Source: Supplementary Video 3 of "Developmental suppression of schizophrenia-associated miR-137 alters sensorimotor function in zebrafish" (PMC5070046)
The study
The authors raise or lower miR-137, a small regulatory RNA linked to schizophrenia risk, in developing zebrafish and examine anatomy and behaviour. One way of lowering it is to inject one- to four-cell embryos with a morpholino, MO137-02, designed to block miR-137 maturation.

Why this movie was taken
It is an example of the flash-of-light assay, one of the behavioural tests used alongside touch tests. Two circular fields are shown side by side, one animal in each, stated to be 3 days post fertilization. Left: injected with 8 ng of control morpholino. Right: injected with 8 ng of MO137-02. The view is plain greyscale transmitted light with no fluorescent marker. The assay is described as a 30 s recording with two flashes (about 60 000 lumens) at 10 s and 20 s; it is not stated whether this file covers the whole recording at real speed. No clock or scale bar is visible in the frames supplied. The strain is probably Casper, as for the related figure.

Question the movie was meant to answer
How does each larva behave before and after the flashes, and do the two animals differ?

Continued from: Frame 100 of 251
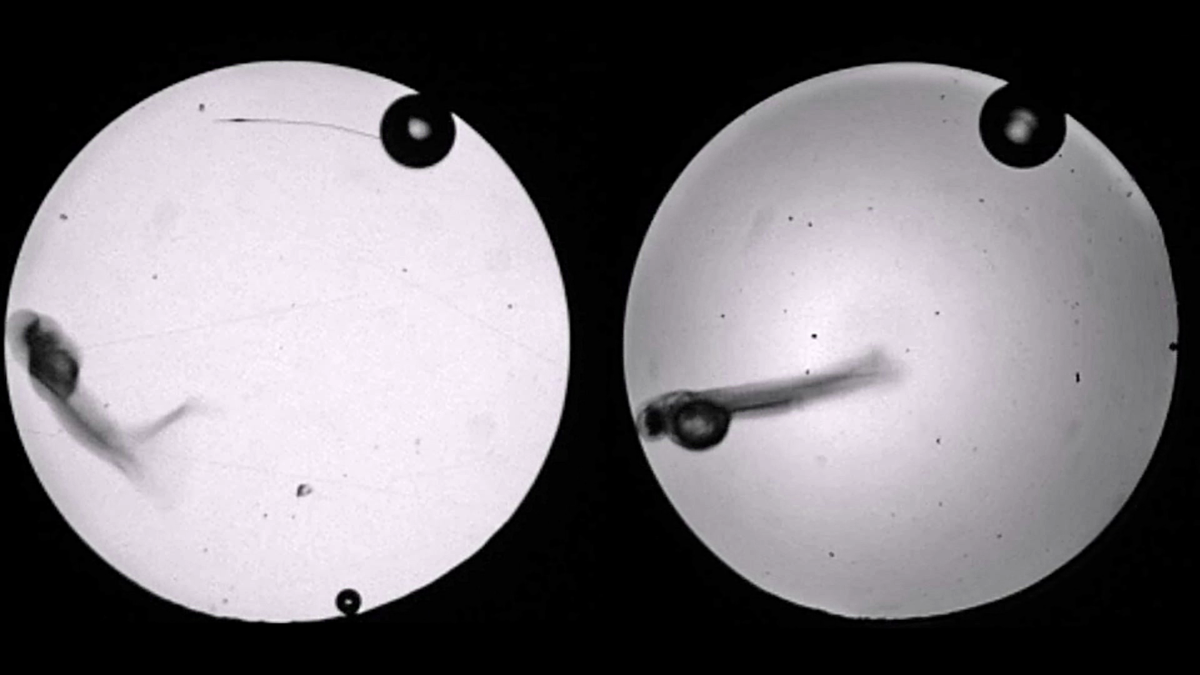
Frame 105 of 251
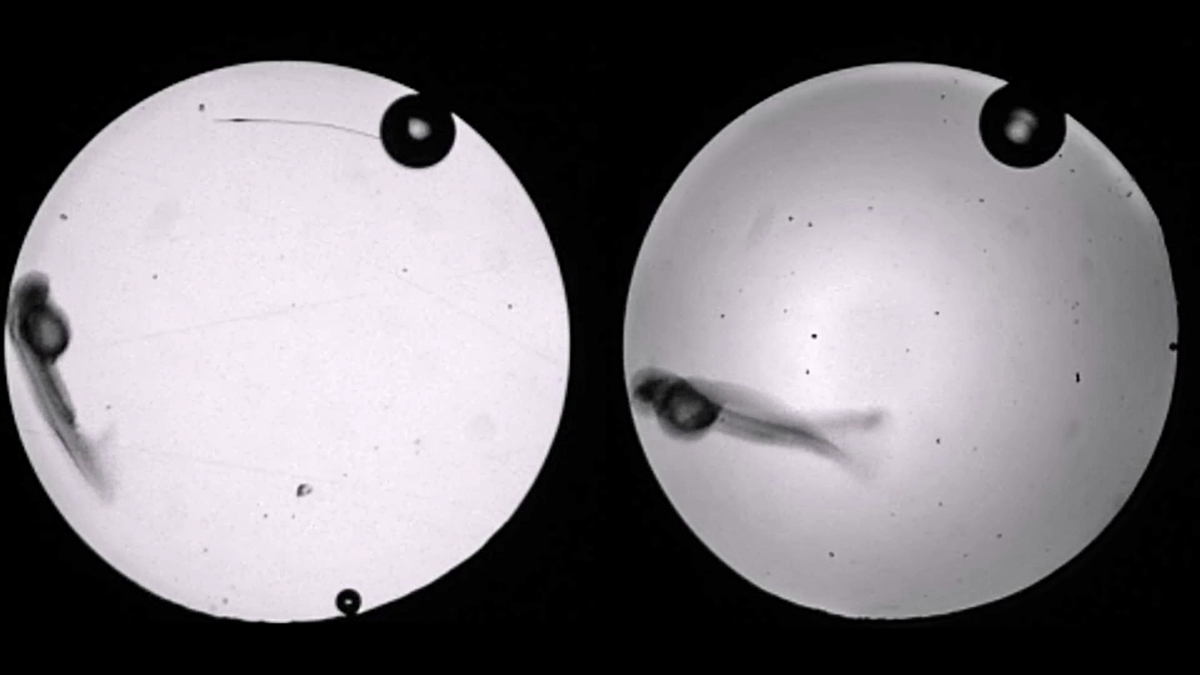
The morphant's spinal circuits are now driving plainly visible beats to both sides. Its tail makes only small sweeps through frame 101, then the whole body swings about the head at the wall. By frame 105, overlapping outlines catch the tail in opposite curves, so left and right muscle contracts in quick succession. This counts against my suggestion that its bout was fading, and shows that MO137-02 has not abolished alternating swimming in this fish. Its yolk now overlaps the trunk more, so a partial roll probably exposes bends that were hidden before, although stronger motor drive could also contribute. The fish gains almost no ground because its head stays at the wall.

The control's drive seems to falter: its trunk is nearly straight in frames 101 to 103, before the tail curls again in frame 104. It shifts only slightly, turning to lie more nearly along the wall. Renewed brainstem drive or touch from the wall could explain the restart. Relative vigour therefore changes within a bout, and a single moment cannot rank the two animals.

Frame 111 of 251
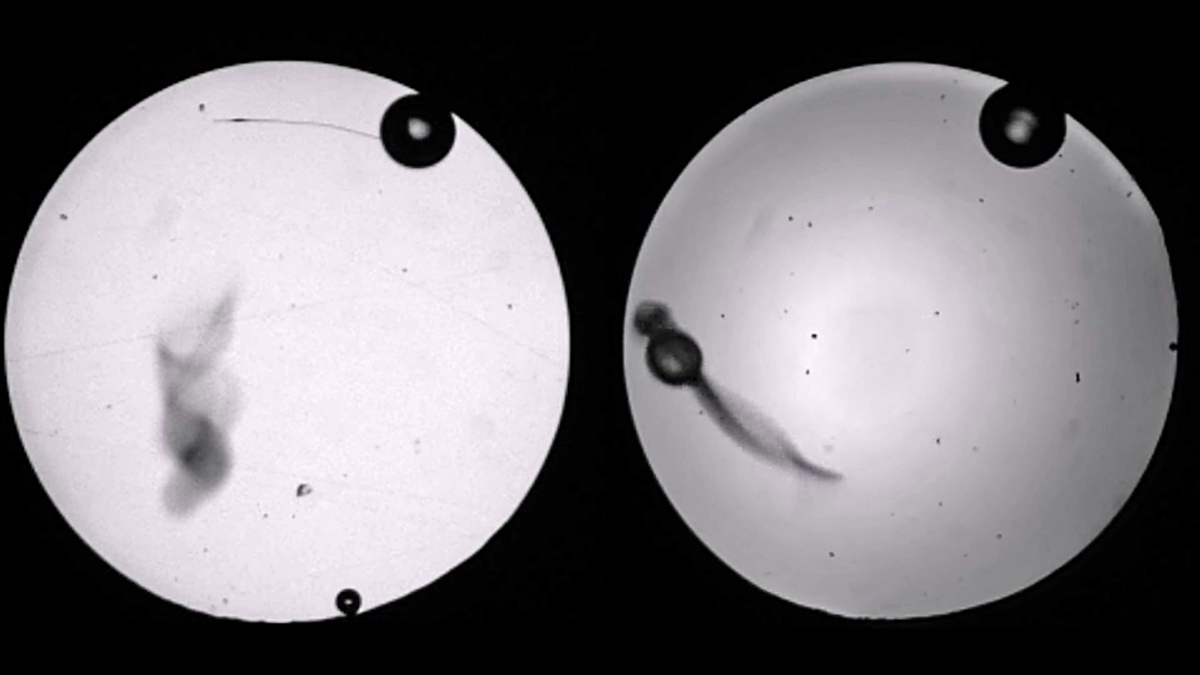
The control's motor system stops, then restarts with a much stronger bout. It lies straight and still along the wall through frames 106 to 108, so its first bout has ended and its spinal circuits have probably gone quiet. Its body begins to move in frame 109, and by frame 110 it is folded into a tight coil, implying strong contraction along one side. By frame 111 it has left the wall, its head now pointing nearly the opposite way, while overlapping tail curves show that beats to both sides drive it forward.

This turn-then-swim order resembles an escape, in which other work implicates the Mauthner cell and related hindbrain neurons, but their activity is not visible here. No new flash precedes it; wall contact or lingering light-evoked arousal could be the trigger.

The morphant beats throughout without a clear pause, its head and yolk now creeping along the wall. Its circuits sustain alternation, but poor progress may reflect the wall as much as weaker propulsion.

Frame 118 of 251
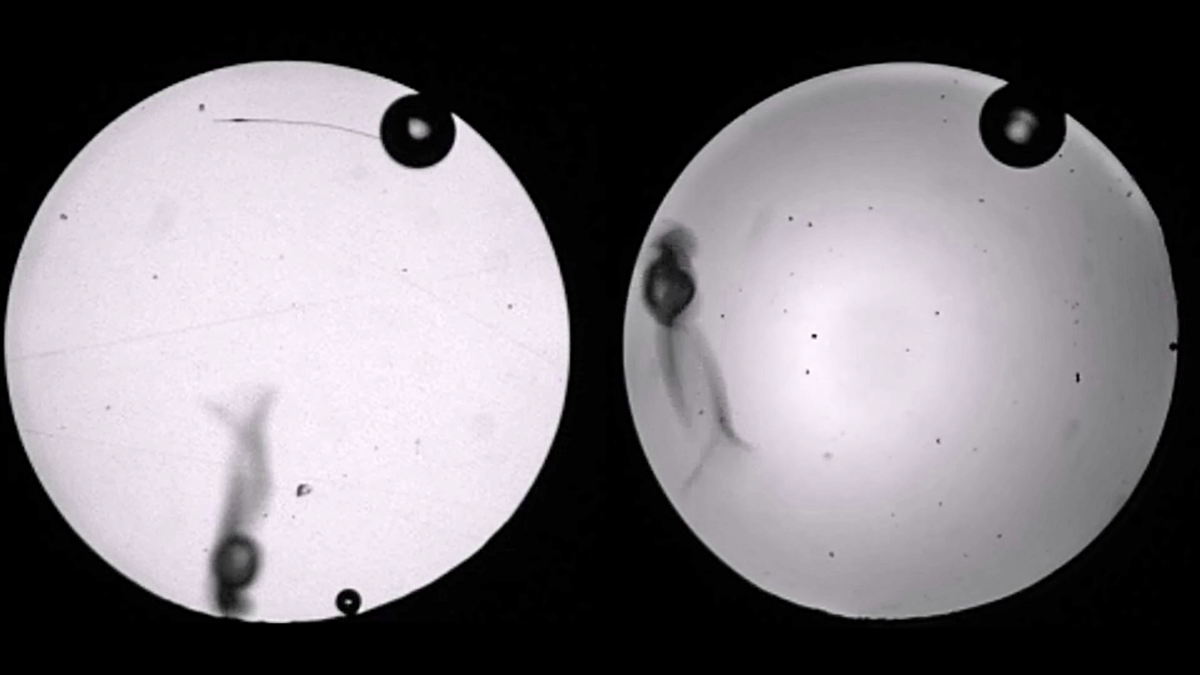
The control's spinal circuits power a fast swim to another stretch of wall, roughly a quarter of the way round the dish from where it rested, then falter and restart there. Its yolk advances about two diameters by frame 115 while overlapping tail curves show left-right beating; the apparent halt at frames 112 to 113 is a repeated image, not a pause in swimming. With its head at the wall, the trunk holds one shallow arc in frame 116 and nearly straightens in frame 117, so motor drive has probably dropped, before opposite tail curves return in frame 118. Head contact could have interrupted the rhythm, as head pressure does in frog tadpoles through inhibitory hindbrain neurons (PMC8699619), or re-excited it, but the bout may simply have waned and resumed.

The morphant keeps beating to both sides, its tail outlines now more widely separated, and moves a little over one yolk diameter along the wall as its body swings more nearly parallel to it. Its alternating strokes are therefore propulsive. The control also beats without advancing once its head meets the wall, which supports obstruction as one reason for the morphant's earlier poor progress.

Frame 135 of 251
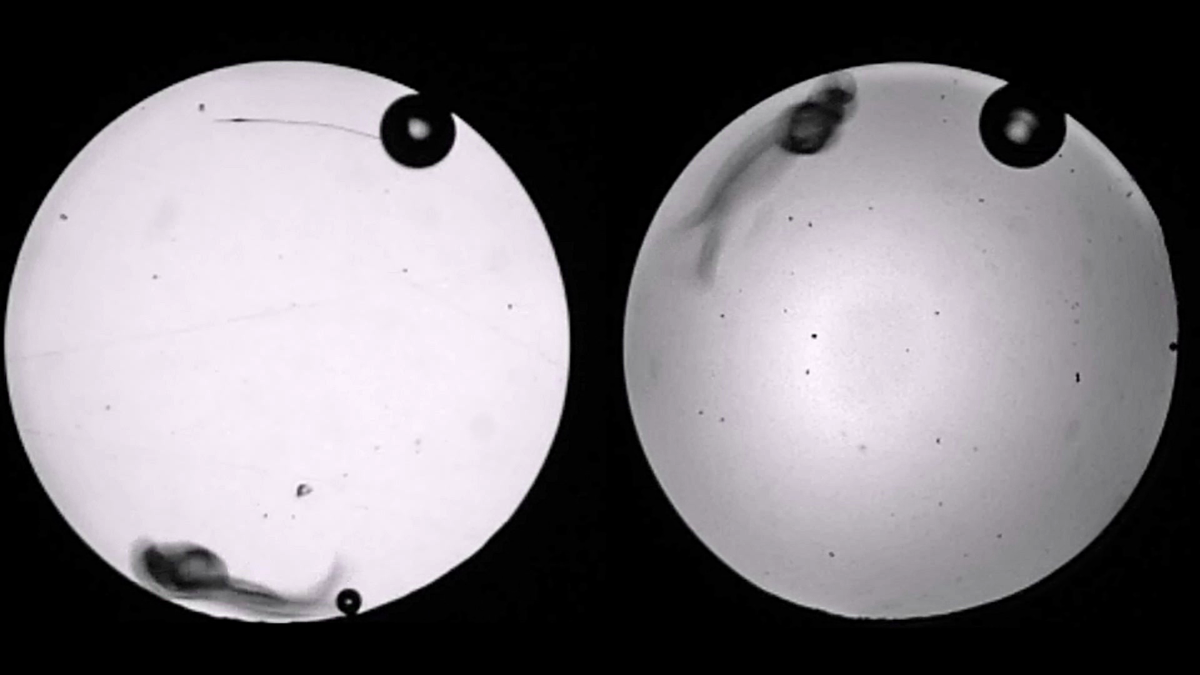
The morphant's spinal circuits now sustain effective travel. Its yolk moves roughly four diameters along the wall while overlapping tail curves show left and right muscle alternating faster than the frames resolve. A single sharp, nearly straight outline at frame 121 suggests a momentary drop in drive, so its activity is not entirely unbroken. With both eyes visible and the yolk in line with the trunk, the fish has rolled nearly upright, which supports my view that side-lying hid earlier bends. Better alignment with the wall probably also helps its strokes become thrust, making a lasting propulsion defect less likely.

The control works in shorter episodes. It bends repeatedly while pivoting at the wall, lies straight at frames 127 and 129 with no visible movement, then curls strongly by frame 132 and moves off along the wall by frame 135. Its swimming drive probably lapses and is re-excited, perhaps by touch. The morphant's more persistent activity could reflect prolonged brainstem excitation or weaker termination of swimming, but continuing wall contact and individual variation remain alternatives. No second flash is evident yet.

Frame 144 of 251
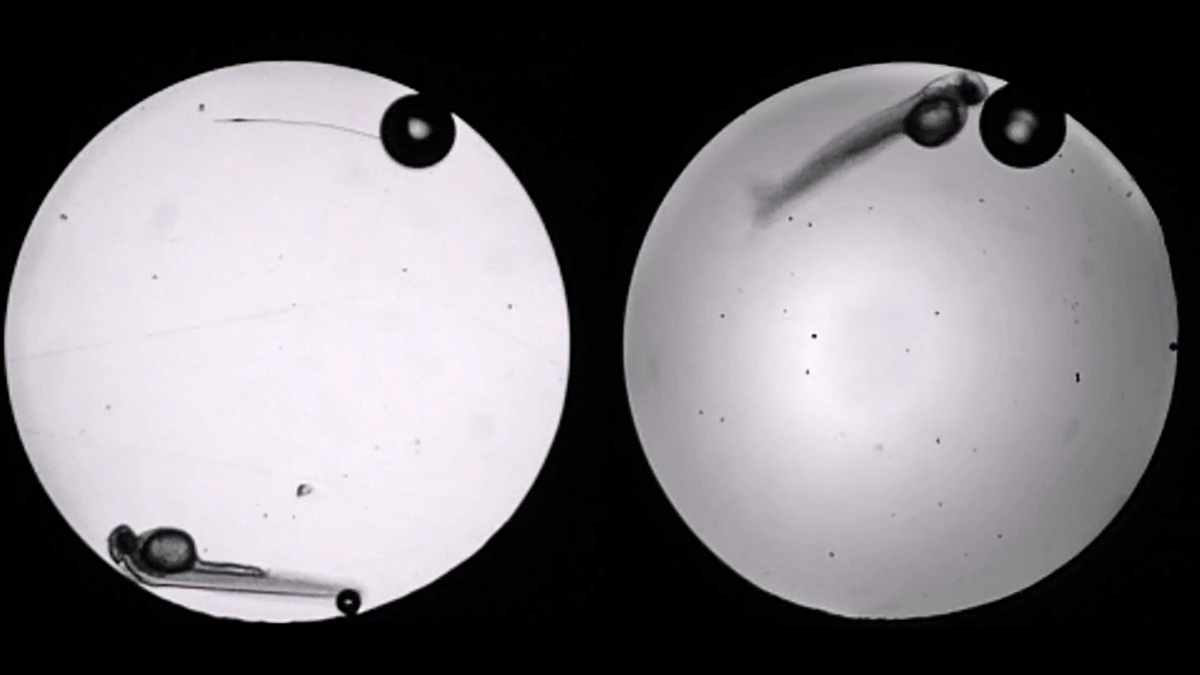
The control's swimming drive has switched off again, while the morphant's circuits keep cycling. By frame 137 the control lies straight on its side along the wall, and it stays there without visible movement through frame 144. Its motor neurons are probably silent, with brainstem excitation back below the threshold for swimming. It rests with its back at the wall, so steady contact alone does not sustain swimming in this fish. That slightly weakens wall contact as the explanation for the morphant's persistence, although a swimming fish keeps renewing its own contact.

The morphant advances about two yolk diameters, and its blurred, forked tail outlines show continued beating. The visible sweep narrows after frame 137, but its yolk again lies beside the trunk, so a partial roll back onto its side could hide bends as readily as weaker drive could reduce them. Its activity, begun by frame 77, has outlasted several control episodes. Impaired termination of swimming is plausible, but one pair cannot establish it.

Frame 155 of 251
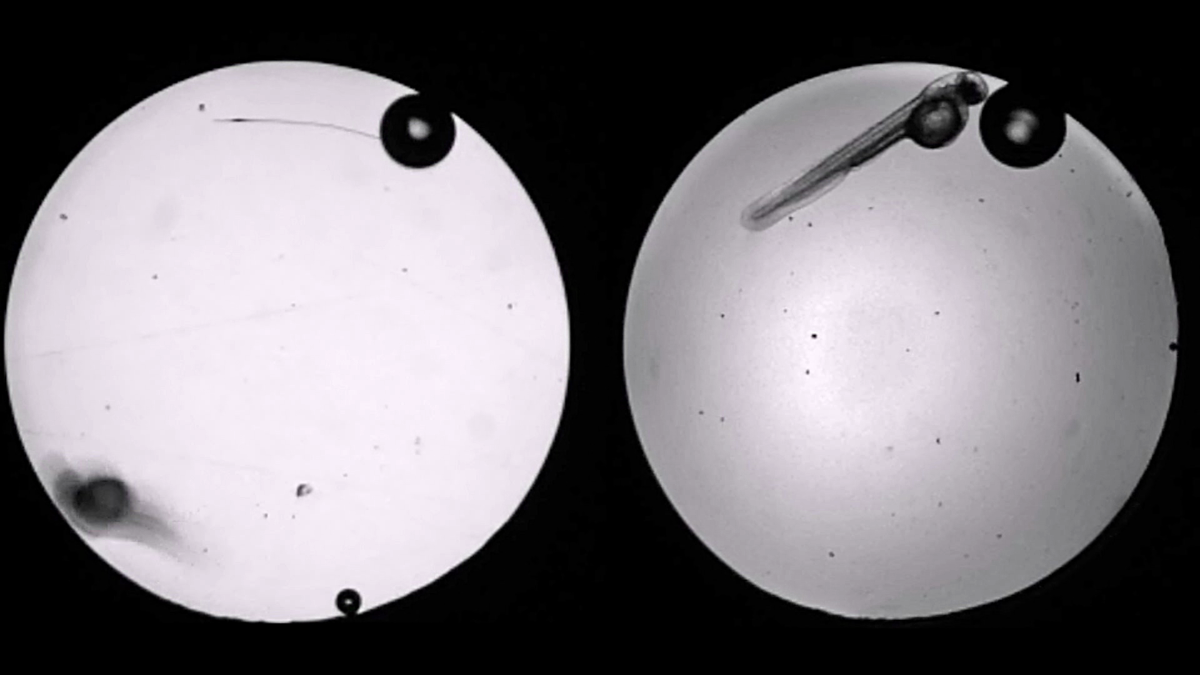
The two animals swap states: the morphant's swimming circuits fall silent and the control's restart. The morphant's tail, still a blurred fork at frame 144, is sharp and straight by frame 146, and the fish stays motionless through frame 155. Its motor neurons have probably stopped firing as brainstem excitation waned or stop signals took over. My suggestion of impaired termination therefore needs narrowing: this fish can end a bout, though later than the control ended any of its own. It stops with its head still at the wall, so contact alone does not sustain its swimming either; muscle fatigue could also have contributed.

The control rests through frame 148. Its head begins to move in frame 149, its tail curls strongly by frame 151, and blurred strokes carry it about one and a half yolk diameters along the wall by frame 155. With no new flash and some 90 frames since the first, this bout may be spontaneous or reflect lingering arousal, and cannot be confidently credited to light.

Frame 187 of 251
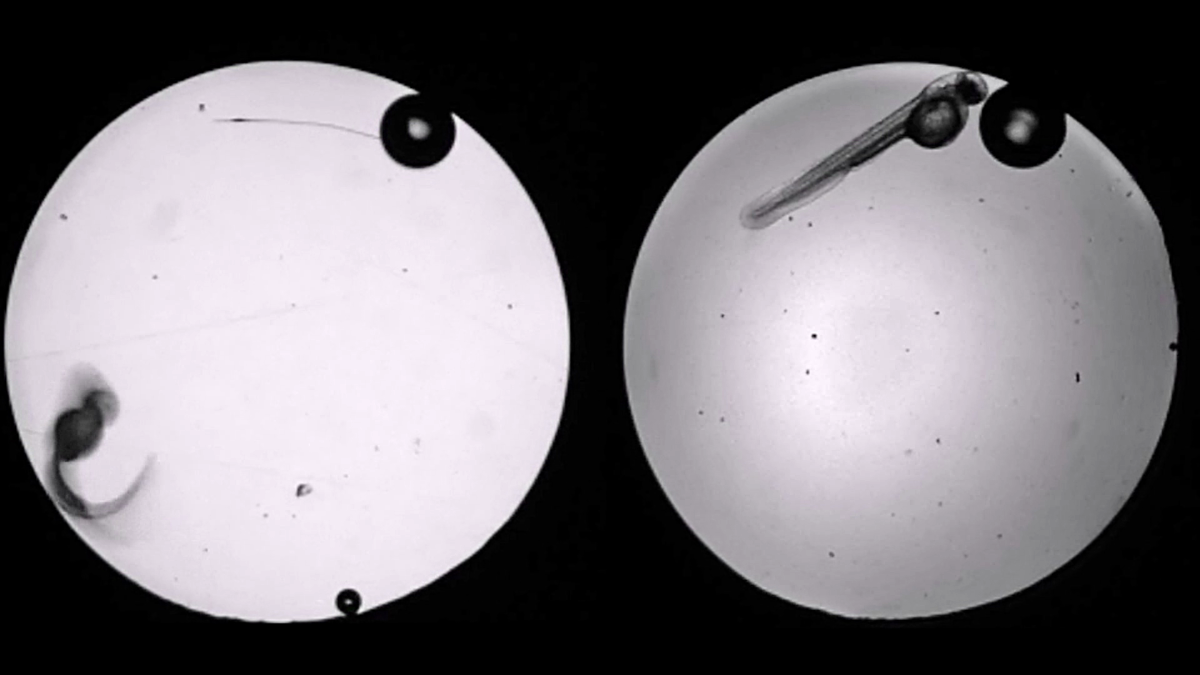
The two motor systems now behave differently: the control's starts, stops and restarts, while the morphant's stays silent. The control swims about one and a half yolk diameters farther along the wall, its trunk still arched at frame 160, then straightens in frame 161 and lies still from 162 to 184. It stirs again in frame 185, and by frame 187 its head and tail have swung toward the same side, away from the wall, so muscle along one flank is contracting strongly and probably opening another bout. No frame in this interval brightens, so no visible flash triggers the restart and it may be spontaneous.

The morphant shows no movement, extending its rest to about 40 frames, probably 1.5 to 1.8 s. This argues against continuous hyperactivity; its motor output so far is one long bout against the control's several short ones. In other work, embryos of about 30 h do not contract to a second flash soon after the first (PMC12338983), and post-bout inhibition or fatigue could also explain this quiet. Its response to a second flash would help test that.

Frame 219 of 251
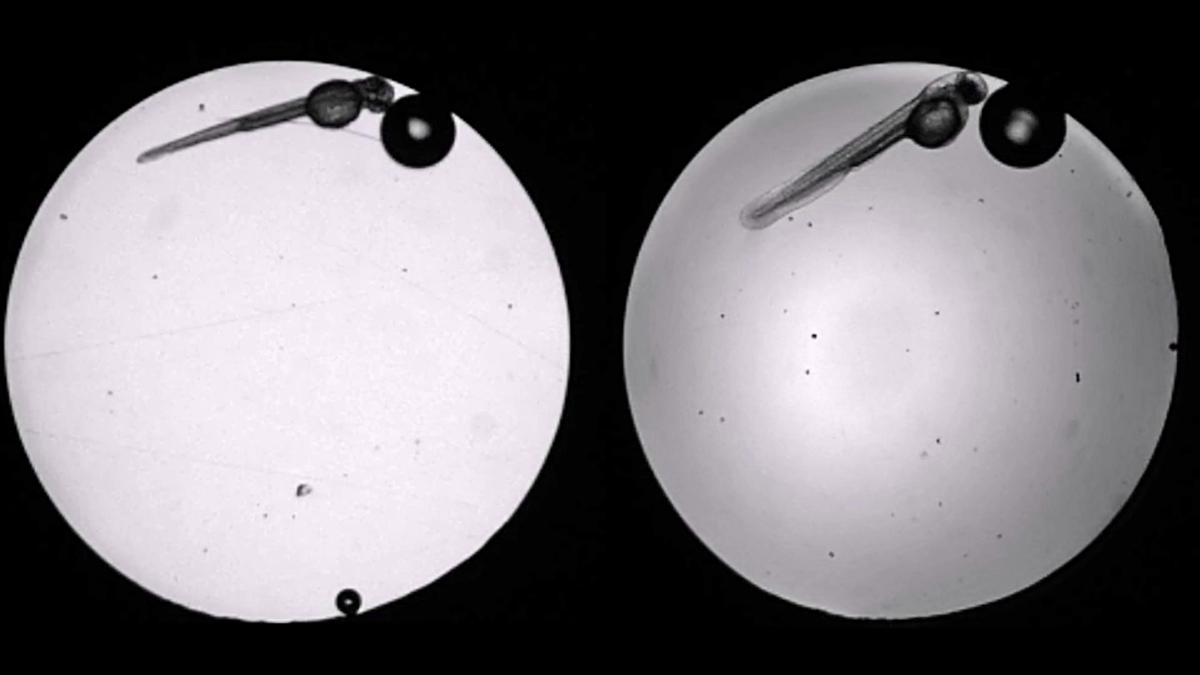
The strong bend at frame 187 did open a bout: the control's spinal circuits power a fast swim, then wind down and fall silent. Its body partly unbends by frame 189 and folds again into a tight coil at frame 190, so strong one-sided contraction recurs before swimming takes over. Its yolk travels about four diameters by frame 192 and roughly three more by frame 198, when forked tail outlines show wide strokes to both sides. Progress then slows along the wall as the sweep narrows through frame 208, and the fish is straight and still from frame 212. Its yolk now lies in line with a narrow tail, so it is roughly upright and its bends face the camera; the shrinking strokes therefore probably reflect fading motor drive, although the wall and bubble also block its head.

The morphant stays motionless, extending its rest to about 73 frames, while the control has swum twice. This further weakens any idea of lasting hyperactivity. Long post-bout inhibition, fatigue or ordinary quiescence could explain it. With no second flash evident, its responsiveness remains untested, and the control's latest bout looks spontaneous.

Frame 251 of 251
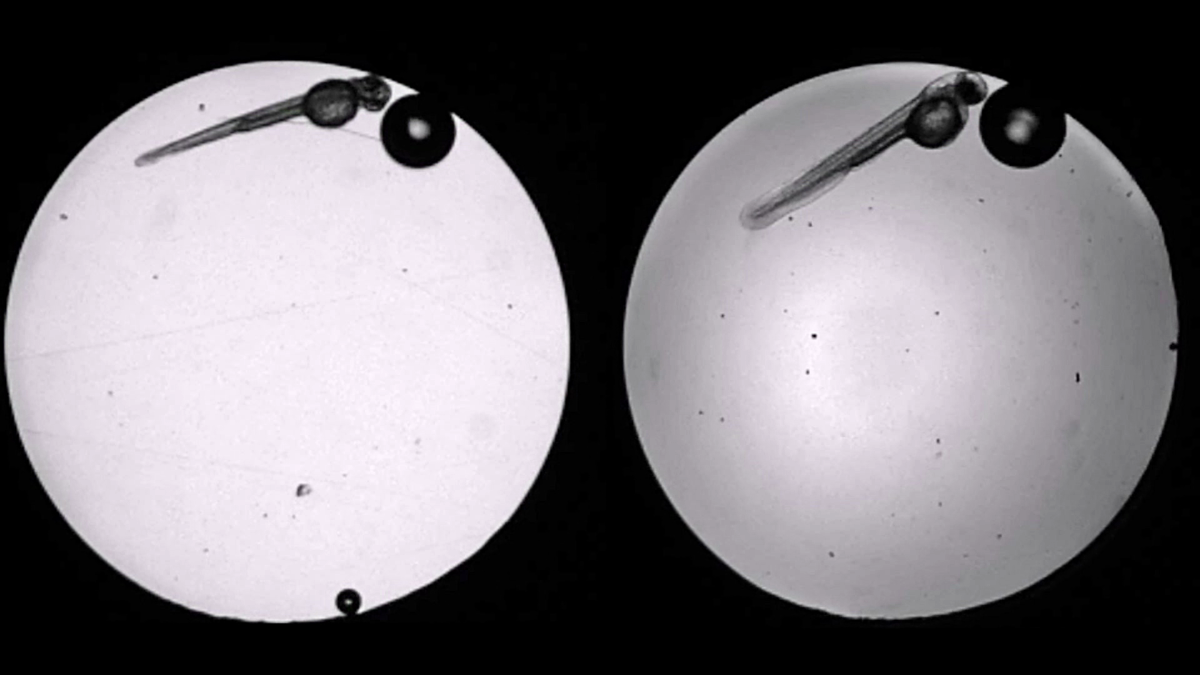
Both motor systems are quiet as the movie ends. The control stays straight and in place, so its spinal swimming circuits have probably stayed below threshold since the last bout. The morphant's rest now spans about 105 frames, roughly 4 to 5 s by the heartbeat clock. Its posture is intact and its heart has kept beating about once every ten frames, as before the flash, so it has not collapsed, but quiescence, long inhibition after a bout and fatigue remain indistinguishable.

No second flash appears, and by the same clock one due 10 s after the first would fall beyond the end of the file. The movie therefore cannot show whether either fish would respond again, or whether the morphant is refractory. It does show that both fish were still before the one marked flash and moved after a delay. The morphant started earlier and swam in one long bout, while the control began later and swam in several shorter ones. MO137-02 therefore left this fish able to swim with alternating strokes, and the timing is compatible with a light response. Different timing or termination of motor drive is possible, but individual variation and wall contact could produce the same contrast, and one pair cannot decide.

